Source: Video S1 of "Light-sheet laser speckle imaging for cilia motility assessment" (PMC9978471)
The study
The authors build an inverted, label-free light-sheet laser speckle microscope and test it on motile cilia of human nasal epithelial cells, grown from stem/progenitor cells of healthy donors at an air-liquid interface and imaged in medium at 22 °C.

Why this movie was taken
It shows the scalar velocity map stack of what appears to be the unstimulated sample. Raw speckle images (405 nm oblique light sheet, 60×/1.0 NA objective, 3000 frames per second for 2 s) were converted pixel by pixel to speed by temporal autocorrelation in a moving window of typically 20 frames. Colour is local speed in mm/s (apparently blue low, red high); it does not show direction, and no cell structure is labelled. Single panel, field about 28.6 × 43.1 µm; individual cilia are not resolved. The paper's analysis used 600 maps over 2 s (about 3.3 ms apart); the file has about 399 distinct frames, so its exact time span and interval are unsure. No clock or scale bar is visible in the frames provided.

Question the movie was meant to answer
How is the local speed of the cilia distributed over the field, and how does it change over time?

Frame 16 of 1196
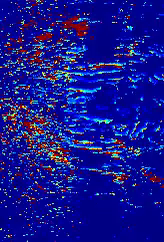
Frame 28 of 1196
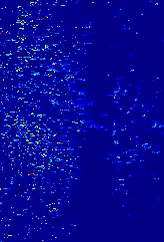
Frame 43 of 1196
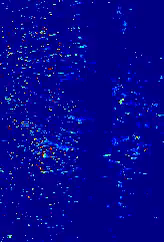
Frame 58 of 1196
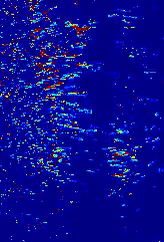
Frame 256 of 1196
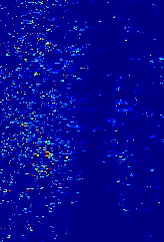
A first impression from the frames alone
The gap may be a side view of the ciliary layer, not bare ground between two cells. Seen: in lulls (frames 28, 43, 205, 256, 376, 484, 1195) the large patch's speckled activity stops at a nearly straight margin along most of the field's length. A thin, roughly parallel strip of activity runs along the far side of the gap (clearest in 43, 484, 478, 1195). By eye from the stated field size, the gap is about 5-6 µm wide, near one cilium length. During surges (16, 239, 478, 580) streaks run across it, nearly perpendicular to the margin, and earlier notes found that they step broadside along it. Inference: this is how cilia would look in profile, with roots along one margin and tips near the other, cut by the oblique light sheet. The patches would then be parts of the epithelial edge or an opposing surface, not top-view carpets of one or two cells. That would change what 'patch', 'gap' and 'two cells in synchrony' mean.

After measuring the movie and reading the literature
The gap borders a tissue edge with cilia
In the one field examined, the quiet band in this speed map is probably not bare ground between two cells, because the paper's transmission image of the field shows a tissue edge along its left side with beating structures, probably cilia, just outside it; whether one layer of cilia reaches right across the band is not supported.

The first reader proposed that the dark band is a side view of cilia rather than bare ground between two cells. Three limits come first. The transmission image cannot be registered exactly to the speed map, and a row-profile attempt failed. There is no depth series or cilia-free sample. And this is one field, with no independent repeat.

The observation holds. In quiet moments the left activity ends at x = 77-87 px, a strip begins at 110-122 px, and the gap averages about 5.6 µm. Surge streaks lie within a degree of the x axis and step broadside up in 11 of 11 strong surges and down in 10 of 10 weak ones. Frame shuffling abolishes the alternation. Compression sharpened the borders, but the gap is also in the printed Fig. 3d.

The best evidence is already printed. Fig. 3a, the same stated field, shows a tissue edge at map x of about 88 to 67 with cell texture on its left only. The authors boxed the region just outside it, x of about 77-112, for Video S3. That box is nearly the gap, and its streaks reverse 12 times each way in the upper group and 9-10 times in the lower. The upper group's beat, 56 frames, matches this movie's 57; the lower group's best lag, 69, does not. Cilia projecting from an edge and sweeping along it is the best reading, about 80% likely. That the streaks are shafts is inferred, because single cilia are not resolved and every zone of the map reverses to some degree.

The stronger claim, roots at the margin and tips at the strip, is not supported. Mid-gap is slower than both borders in 21 of 21 surges, where a tip-ward rise was expected. Fine activity on the two sides is uncoupled (-0.02), while controls at similar distance give 0.16. S3's signal falls to 24% by x = 107, although weak reversing motion persists there, so some cilia may reach the strip's near side. The strip may be other cilia, cilia at another depth, or poorly focused light. The paper warns of poor accuracy at the edges of its effective field, and in both other samples plotted an active patch ends near that boundary. The margin follows the tissue edge only loosely (r = 0.46).

The paper plots the edge but never says 'side view'. Profile viewing is a known geometry. This is a useful correction to how the movie is read, not new biology.

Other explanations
1. Optics set the borders (about 0.35 as a contributor). The effective field of view is x of about 73-123, and the paper links its limits to depth of focus and to poorer signal-to-noise and velocity accuracy at its edges. For: the left patch looks like unresolved speckle with weak directionality; in 2 of 2 other samples plotted (Fig. 4a,d) an active patch ends near the effective-FOV line, by eye. Against: the gap is narrower than that box, and beating is seen there in transmission.

2. The codec makes the straight margins. Shown as a contributor to sharpness; excluded as sole cause because the gap is in Fig. 3d.

3. Bare ground between two top-view ciliated cells (under 0.1). Against: one tissue edge in Fig. 3a and reversing streaks in S3's box. It would need Fig. 3a to be misregistered by several µm.

4. A second set of cilia, or the same edge at another depth, makes the strip and right patch (about 0.25-0.3). For: long streaks have two groups of starts (x of about 64-88 and 96-112) and of ends (80-96 and 112-128); coupling is lost between x = 80-92 and 112-124 (0.06, null up to 0.11). Against: same direction in the same half-beat and zero lag between gap and strip; no structural image resolves that region; optics could do the same.

5. Streaks are light or shadow modulated by cilia elsewhere. Not tested; S3's transmission streaks make it less likely but do not exclude it.

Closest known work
Nearest: PMC9978471 (source, opened). Same field; Fig. 3a shows the edge and Fig. 5 the stroke directions. Left over: an explicit statement that the gap lies beside that edge, and the finding that activity is uncoupled across it.

PMC7312665 (opened, passages): human nasal cilia by high-speed video; states that isolated ciliated cells can be seen in sideways profile, end-on or from above, while most cells in cultured sheets are seen from the apical side. Same: profile viewing is ordinary. Differs: no speckle imaging.

PMC5561030 (opened, passages): Doppler OCT cross-sections separating power and recovery strokes. Differs: axial Doppler signal in airway tissue.

PMC3553101 (not opened; abstract only): micro-OCT of the airway surface showing stroke phases.

PMC9534876 (not opened; abstract only): defocused-speckle sensing of nasal cilia frequency.

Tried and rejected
S3-to-gap row-profile registration failed at the nominal position (r = 0.03-0.20; up to 0.76 only about 20 rows away, and 0.71 at the nominal position in the unrelated left patch), so it proves nothing. Margin against tissue edge was too weak to carry the case. S3's direction signal first gave a 66-frame Fourier period; split by group it is 56 (upper) and 69 (lower), so only the upper group matches S1's beat. Direction reversal was rejected as a gap-specific sign because all five zones reverse. Margin-strip coupling was absent, and same-distance controls showed that the test could detect coupling (0.16). Couplings of neighbouring zones may partly reflect streaks crossing borders and codec smoothing.

